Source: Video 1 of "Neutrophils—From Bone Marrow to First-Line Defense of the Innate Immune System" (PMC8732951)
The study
A review of neutrophil (PMN) biology, covering release from bone marrow, migration into tissue and immune functions at the lesion. The authors illustrate some functions with their own in vitro live-imaging movies.

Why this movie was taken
It accompanies the section on how neutrophils deal with bacteria. Neutrophils (probably human, as in the companion movies; not stated for this one) are embedded in a 3D collagen matrix with an fMLP (chemoattractant) gradient, together with Escherichia coli. The text says the E. coli are stained red; it names no dye. Companion movies use red for a ROS dye (DHR), so whether every red object here is a bacterium is uncertain, especially as some red objects are large for E. coli. Single panel: a grey-brown, phase-contrast-like view with red overlay; nothing in the frame names the cells or the gradient direction. Printed elapsed clock 0:00:00 to 3:54:36 (h:min:s); frame interval not stated. Scale bar 20 µm.

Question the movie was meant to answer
How do neutrophils and E. coli behave towards each other over time in the collagen matrix?

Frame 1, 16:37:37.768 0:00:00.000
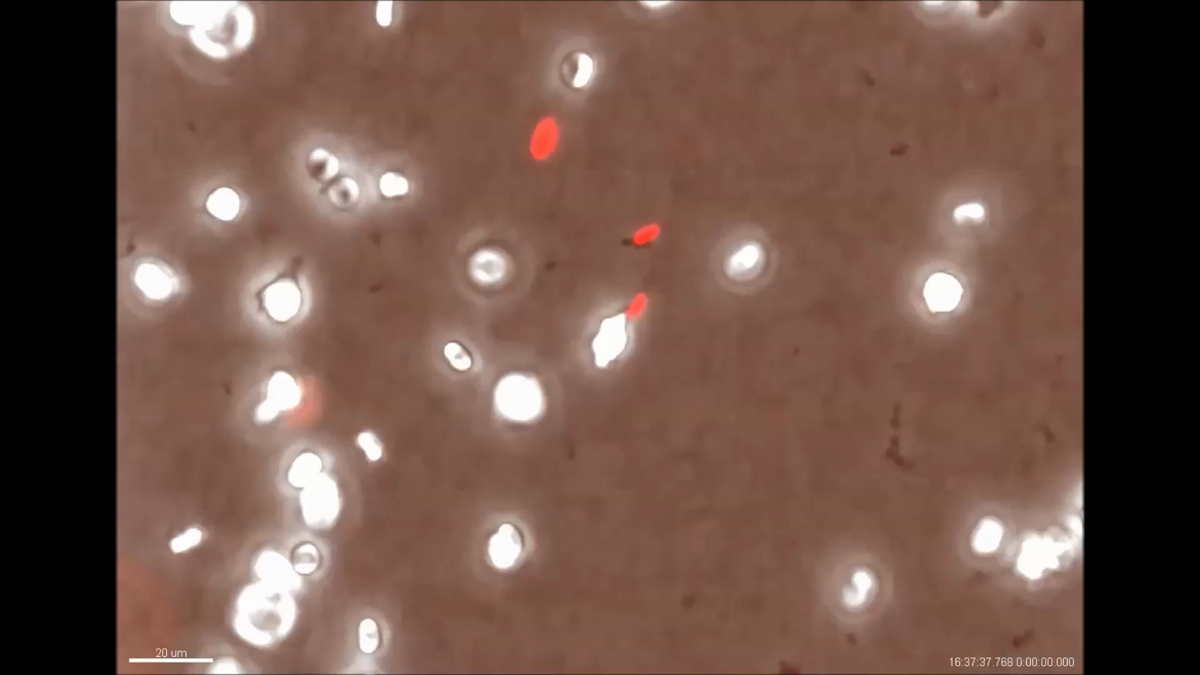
Neutrophils are the first phagocytes to reach a bacterial lesion. They read fMLP, a formyl peptide like those bacteria release, through G-protein-coupled receptors that polarise actin and drive amoeboid crawling through matrix. On contact they can engulf a microbe and kill it with granule contents and reactive oxygen, or release DNA traps. Here they share a collagen gel with E. coli, and the experiment asks whether they find and take up the bacteria, and whether the bacteria outgrow them.

At time zero most of the larger cells, about 8–12 µm across and phase-bright, are rounded and so are probably neutrophils not yet polarised. A few are elongated or irregular, and others sit in clusters, so some may already be adherent or moving; a single frame cannot show migration or the gradient's direction.

The identity of the bacteria is less clear. The sharp stained bodies are roughly 6–10 µm long, too big for single E. coli, so they may be clumps, or other cells that took up dye. The scattered dark rods, a few micrometres long, fit bacterial size better but carry no evident stain. One stained body touches an elongated cell, which shows contact or overlap, not uptake.

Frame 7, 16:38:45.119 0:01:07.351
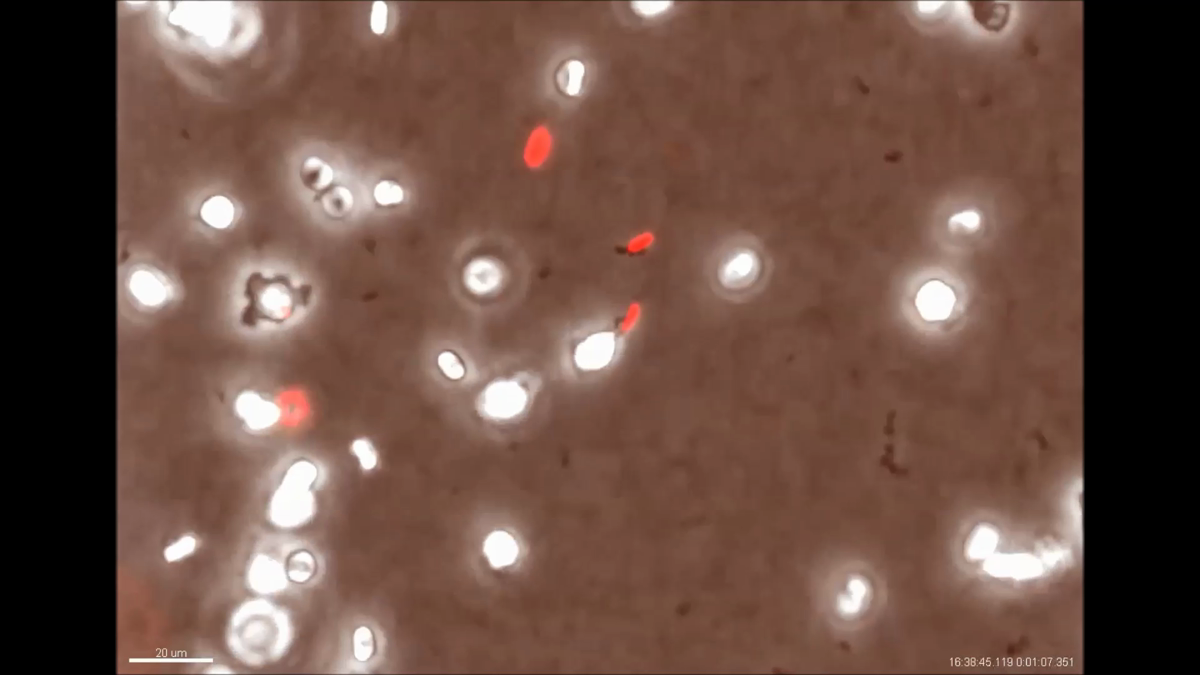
A subset of the large cells is now actively changing shape, as expected of neutrophils whose actin cortex has polarised. Nearly all the change falls after the first 22 s. One round cell has flattened into a thin, ruffled skirt around its bright body, probably actin-driven lamellipodia, and a small stained spot now lies over it, which could be cargo beneath, on or inside it. Another cell has put out a protrusion. Allowing for whole-field drift, two cells in the left-hand chain moved about 5 µm, a speed typical of crawling neutrophils. No common direction shows yet, so this could be chemokinesis.

The elongated cell drew most of its body back and rounded while the stained body it touched stayed put, but a thin dark process still runs from the cell to the target, so contact is probably kept and uptake has neither happened nor been given up. The blurred stained body became sharper and ring-like, more likely focus than new staining. The dark rods only drift with the field, so if they are bacteria, they are not swimming. Many smaller oval cells are equally inert, so some may be contaminating red cells rather than resting neutrophils.

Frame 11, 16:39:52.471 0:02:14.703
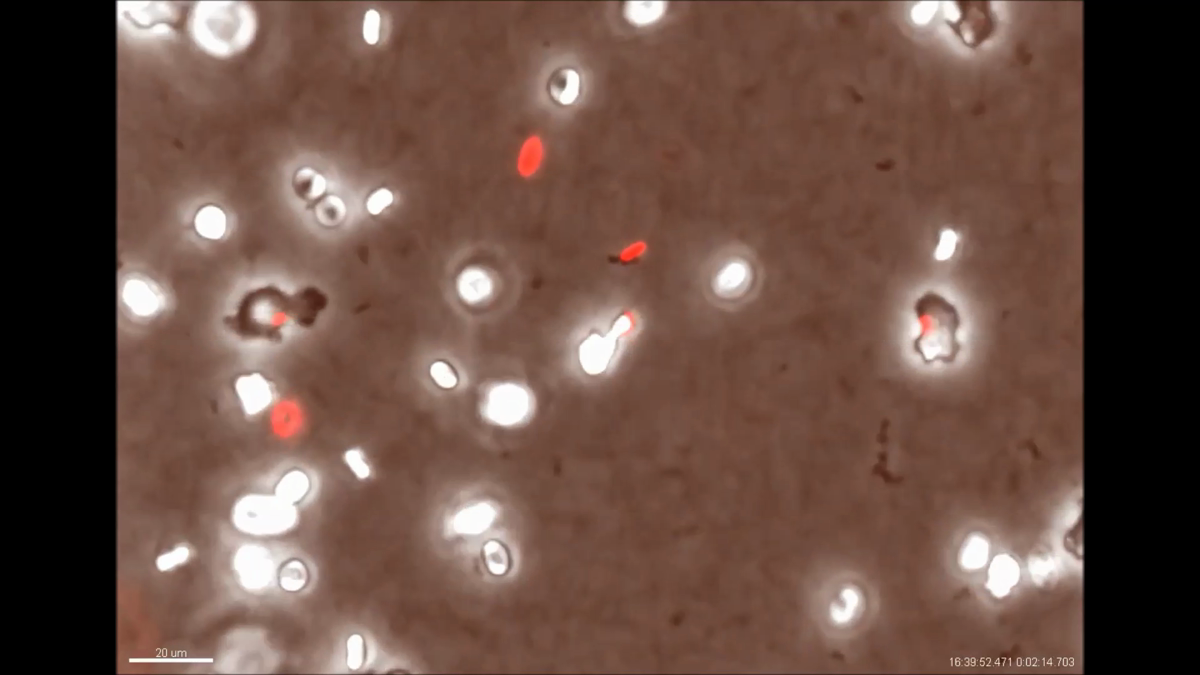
The neutrophils are becoming more active, and one now appears to be engaging a target. The cell that had drawn back from the stained body sends out a thick protrusion that reaches it and covers most of it, leaving only an edge at the tip. This is probably an actin-driven pseudopod starting phagocytosis, though simple overlap is not excluded.

A second round cell flattens and ruffles within about 22 s, revealing a stained spot. The first flattened cell extends a new lobe but keeps its own spot. Both spots probably represent cargo hidden while the cells were thick and phase-bright, either ingested or trapped beneath; new ROS staining is also possible.

Another cell crawls roughly 10 µm off a smaller oval cell, mostly in the last 45 s, a normal neutrophil pace. The active cells still share no direction, so chemotaxis is not evident. The dark rods and other stained bodies only drift.

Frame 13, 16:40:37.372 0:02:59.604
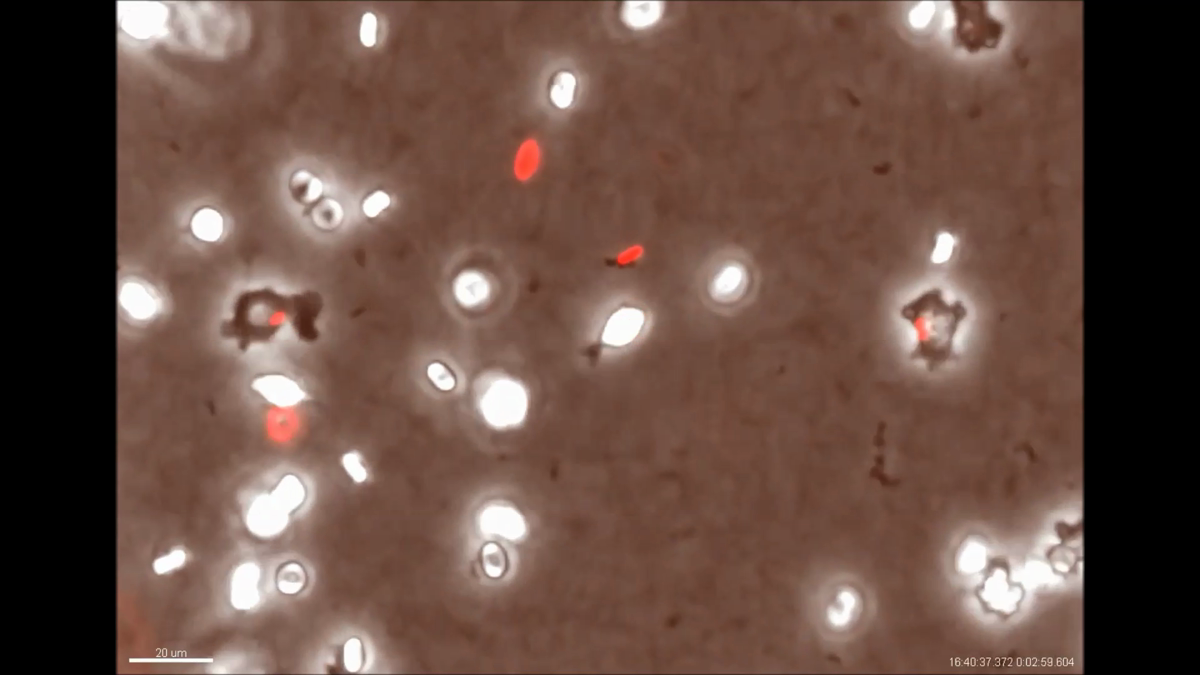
The neutrophil that had reached for the stained body has now moved its whole body onto the target. Its rounded rear has flowed about 9–10 µm into the former pseudopod, leaving a thin dark tail, probably a uropod retracting by myosin contraction. The stained body can no longer be seen, which fits engulfment, but this thick, phase-bright cell could also simply be masking it, as seemed to happen with the earlier spots.

A second neutrophil crawls about 7 µm, stretches into a spindle and now touches the ring-like stained body. No part of the target is clearly enclosed.

Both flattened cells keep their spots while remodelling: one broadens its lobe into a fan, the other extends several short protrusions. Retention during reshaping favours internal or firmly bound cargo, and one spot now looks rod-like, closer to bacterial size. More cells at lower right develop ruffled skirts, so activation is spreading, still without one shared direction.

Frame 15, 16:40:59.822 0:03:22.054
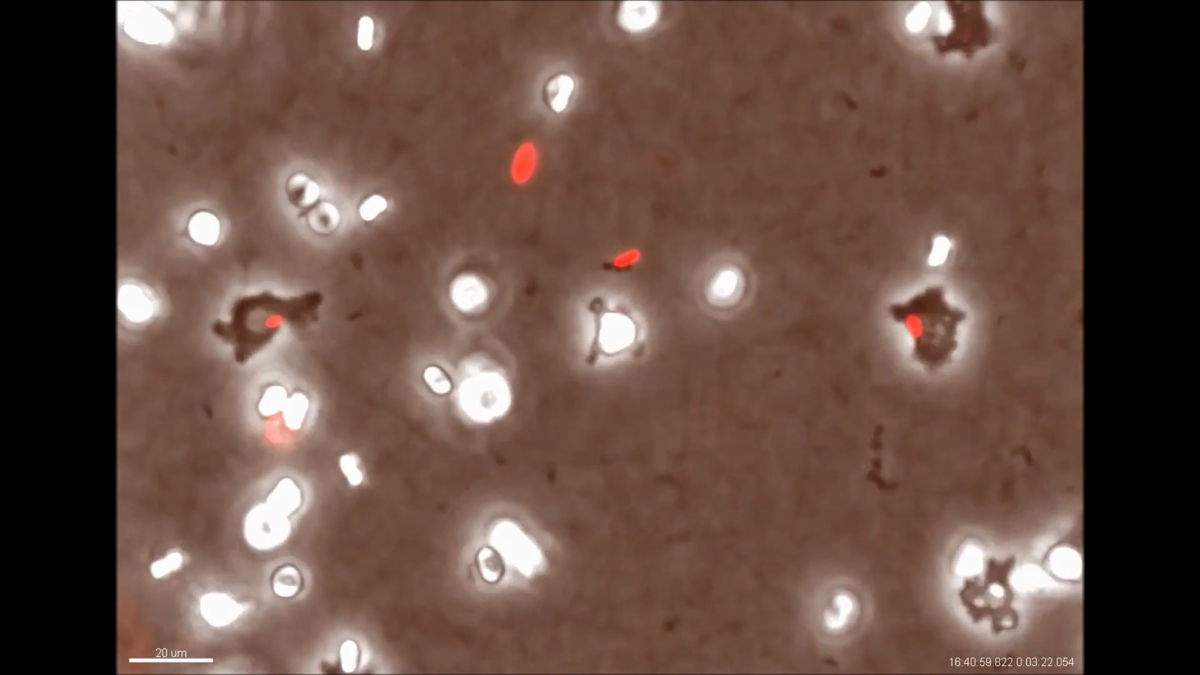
The neutrophil touching the ring-like stained body has changed from a spindle into two lobes, with the cleft facing the target. The lobes now overlap its near edge, which could be a phagocytic cup advancing by actin polymerisation around bound cargo. The target also looks fainter, but masking or defocus explains that as well as uptake does, and much of it remains outside.

The neutrophil that covered the other stained body stops being a smooth oval with a tail and pushes out several thin, dark protrusions around a thick centre. Its target stays hidden, so engulfment is still unproven.

Both cargo-bearing flattened cells reshape again while keeping their spots. A neutrophil at lower right has now flattened fully without showing any, so flattening itself does not create the signal, which supports real cargo, though ROS confined to phagosomes remains possible.

Two other neutrophils crawl about 7 µm in roughly opposite sideways directions, so a chemotactic bias is still not evident.

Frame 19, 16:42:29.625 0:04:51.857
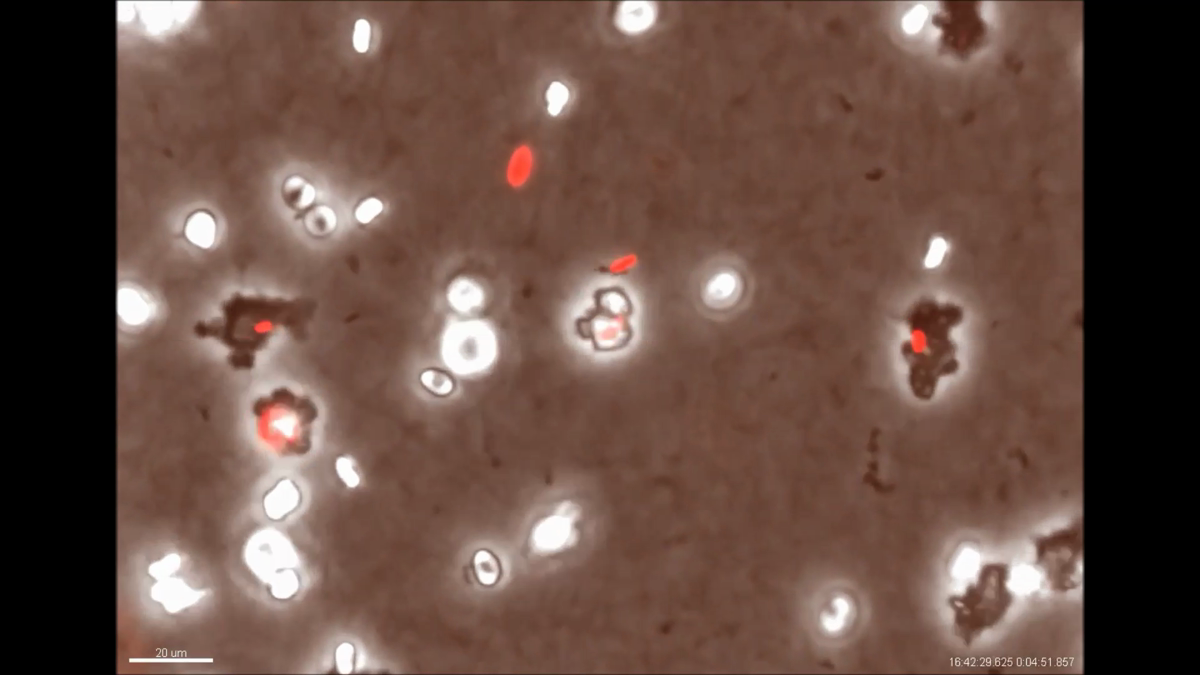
Two neutrophils have gone further in handling stained targets. The one beside the ring-like body merges its two lobes into a compact droplet along the target's edge, then flattens over it within about 45 s. A ruffled, petal-like margin now surrounds both the bright cell centre and the stain. This fits actin-driven spreading around a large particle, perhaps a phagocytic cup, but closure is not shown.

The neutrophil that hid its target reveals faint, patchy stain within its outline as it thins. This favours uptake, with masking explaining the earlier disappearance; the patchiness could mean break-up of cargo or just uneven masking. A second stained body just outside it remains untouched.

The spots in both flattened cells shift about 2–3 µm beyond field drift, each with its own cell, so the cargo is carried, not trapped passively beneath.

Other neutrophils crawl about 6–13 µm in four different directions, still without common chemotaxis, and another flattens at the right edge.

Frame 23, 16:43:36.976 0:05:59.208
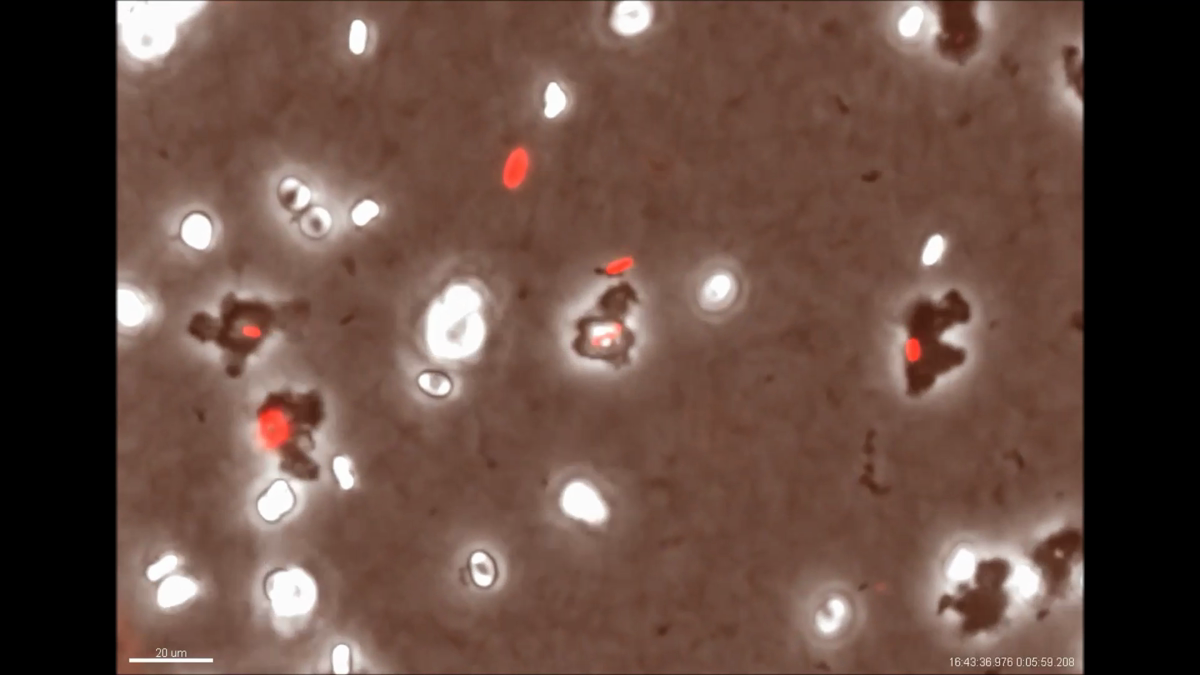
The neutrophil on the ring-like stained body finishes flattening but spreads away from its target, sending two lobes to the far side while the stain stays put and overhangs the cell's edge. That weakens my phagocytic-cup reading: it looks more like adhesion or stalled uptake of a large particle. As the thick cell centre thins, the stain regains strength, so masking probably explains its earlier fading.

The central neutrophil now shows sharper, angular stain within its thick body, strengthening the case for uptake. In the last 45 s it pushes a broad lobe toward the second stained body but stops just short, perhaps responding to it, perhaps by chance.

Both other cargo-bearing neutrophils carry their spots another 2 µm or so while reshaping. Elsewhere, one crawls about 11 µm, mostly in the first 22 s, then slows and rounds up. Two others come to overlap the cells beside them, probably by climbing over them; one hides a small oval neighbour, but engulfment is not shown.

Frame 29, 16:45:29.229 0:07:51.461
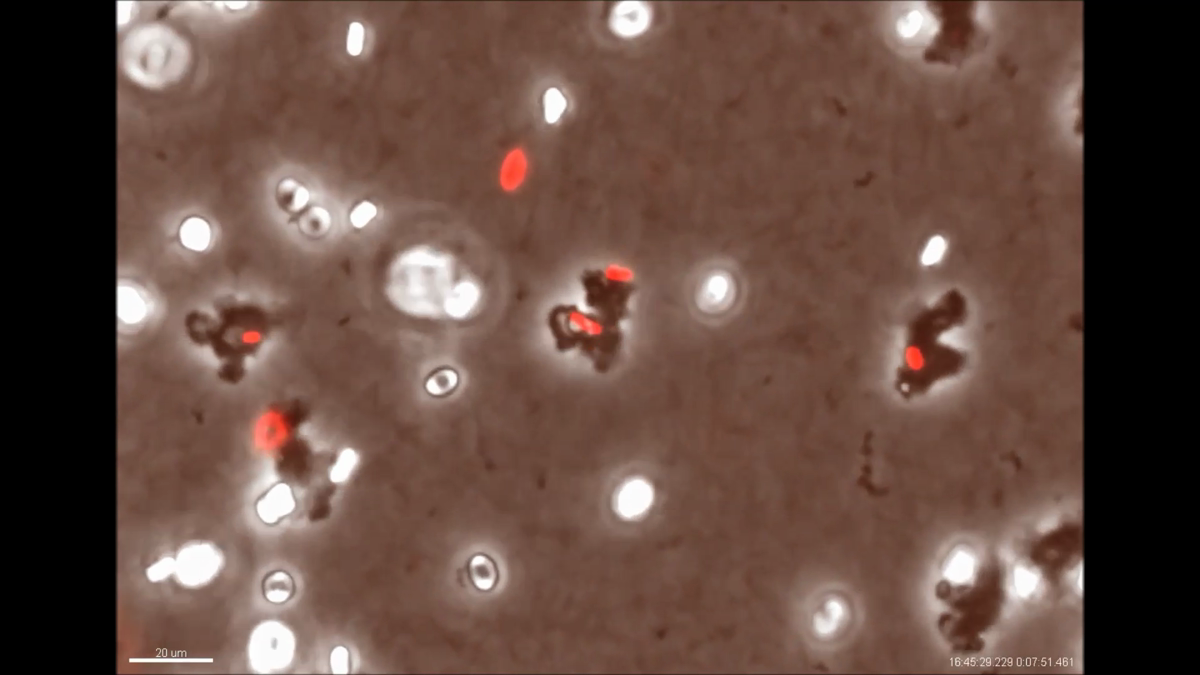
The central neutrophil has made contact with its second target: within about 45 s its lobe reaches the stained body, which then turns and shifts about 1 µm beyond drift toward the cell. This suggests adhesion and gentle pulling, but the body still sits at the lobe's tip, so uptake is unproven. Inside the thinning cell, the first stain resolves into one continuous rod, carried about 5 µm and swung to a new angle in the last 45 s. That supports internal cargo and points to masking, not break-up, for its earlier patchiness.

The neutrophil at the ring-like body withdraws much of its margin there and extends away past a small oval cell, leaving the stain behind, so uptake looks stalled or abandoned. The other two cargo-bearing cells keep their spots.

Lower left, a neutrophil crawls about 13 µm, uncovering an intact oval cell, so it had overlain that neighbour, not engulfed it. Other cells move about 8–12 µm in differing directions, some blurring, probably climbing through the gel; chemotaxis remains unsupported.

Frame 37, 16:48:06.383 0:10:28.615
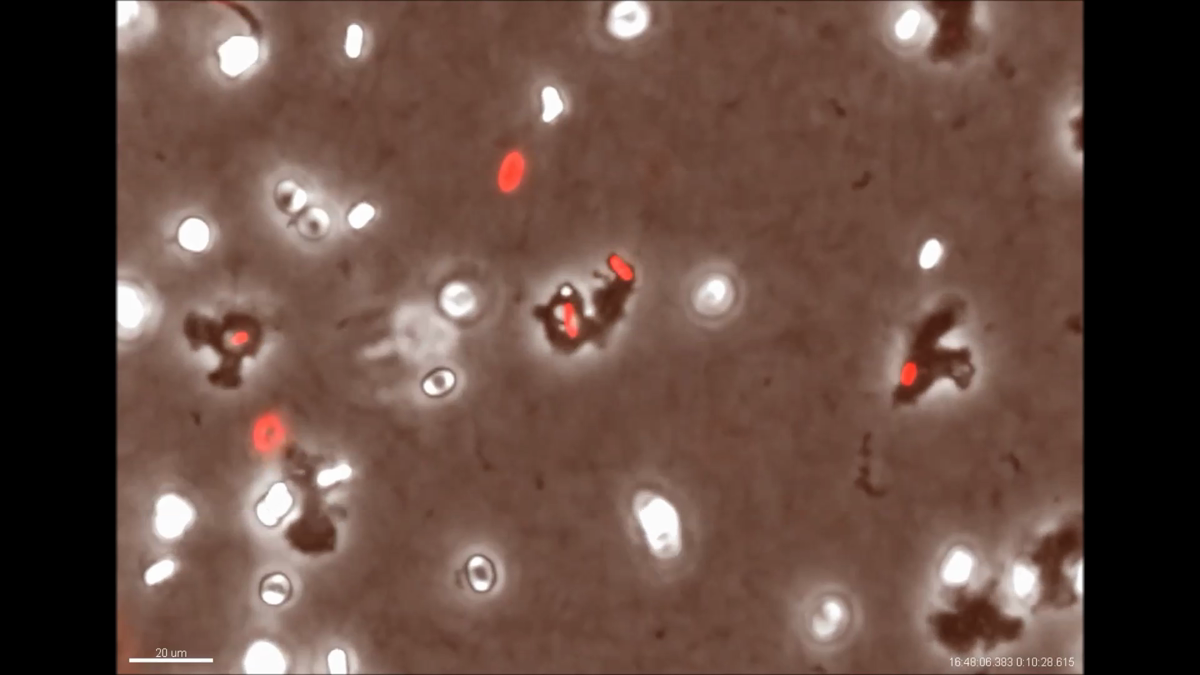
The central neutrophil remains attached to its second target as it deforms. Its body and lobe separate into two masses joined by a narrow bridge, while the target swings at the lobe's tip and shifts about 2 µm outward. A body that follows the lobe both inward and outward is probably firmly bound; a thin dark rim now borders it, but closure is still not shown. The first rod turns nearly upright as it is carried about 3 µm the other way, again fitting internal cargo.

The neutrophil at the ring-like body now largely abandons it. After turning and nudging the small oval cell, it sends most of its mass 15–20 µm away behind a broad front, trailing a thin rear, mostly in the last 90 s. Target size or weak recognition may explain the failed uptake.

The two other cargo-bearing cells carry their spots about 2 and 4 µm. A blurred neutrophil spreads into fingers, probably in another plane. Several others crawl about 9–13 µm in differing directions; one, entering at upper left, trails a thin, curved dark process that passes a faint stain lying at the border.

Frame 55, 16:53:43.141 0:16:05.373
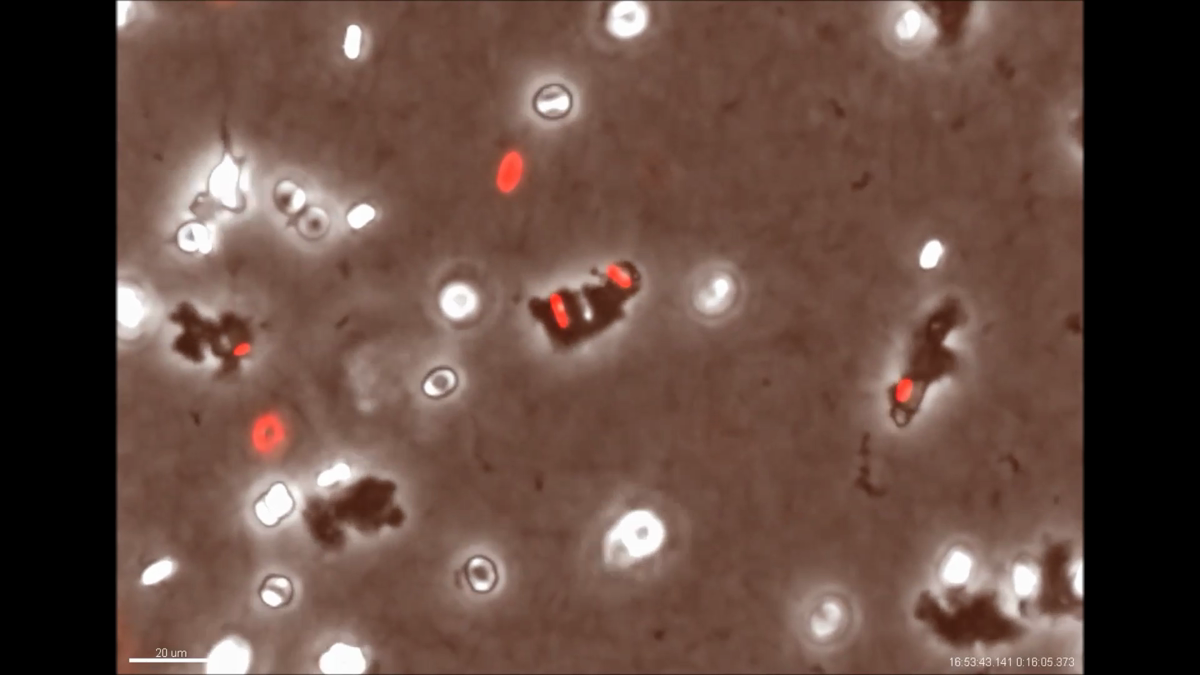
The central neutrophil now appears to be taking in its second target. At about 0:12 the target jumps some 2 µm inward, and in the same step a cell margin curves around it beyond the tip, as the cell's two masses merge back into one broad body. This fits an advancing phagocytic cup, though sealing is not shown; a dark rod that lay beside the target stays outside. The first rod remains within the cell and travels about 4 µm. The right-hand neutrophil elongates with its cargo near a narrow rear bearing clear, rounded swellings, perhaps blebs or vacuoles. The left one now holds its stain at the cell edge, so firm surface binding remains possible there.

The neutrophil at the ring-like body leaves completely, confirming failed uptake. Another crawls about 30 µm from the upper border, trailing a thin tail, and in the last 40 s reaches a round neighbour. A lower neutrophil goes about 14 µm one way, then partly reverses, more like random searching than chemotaxis. The dark rods neither swim nor visibly multiply.

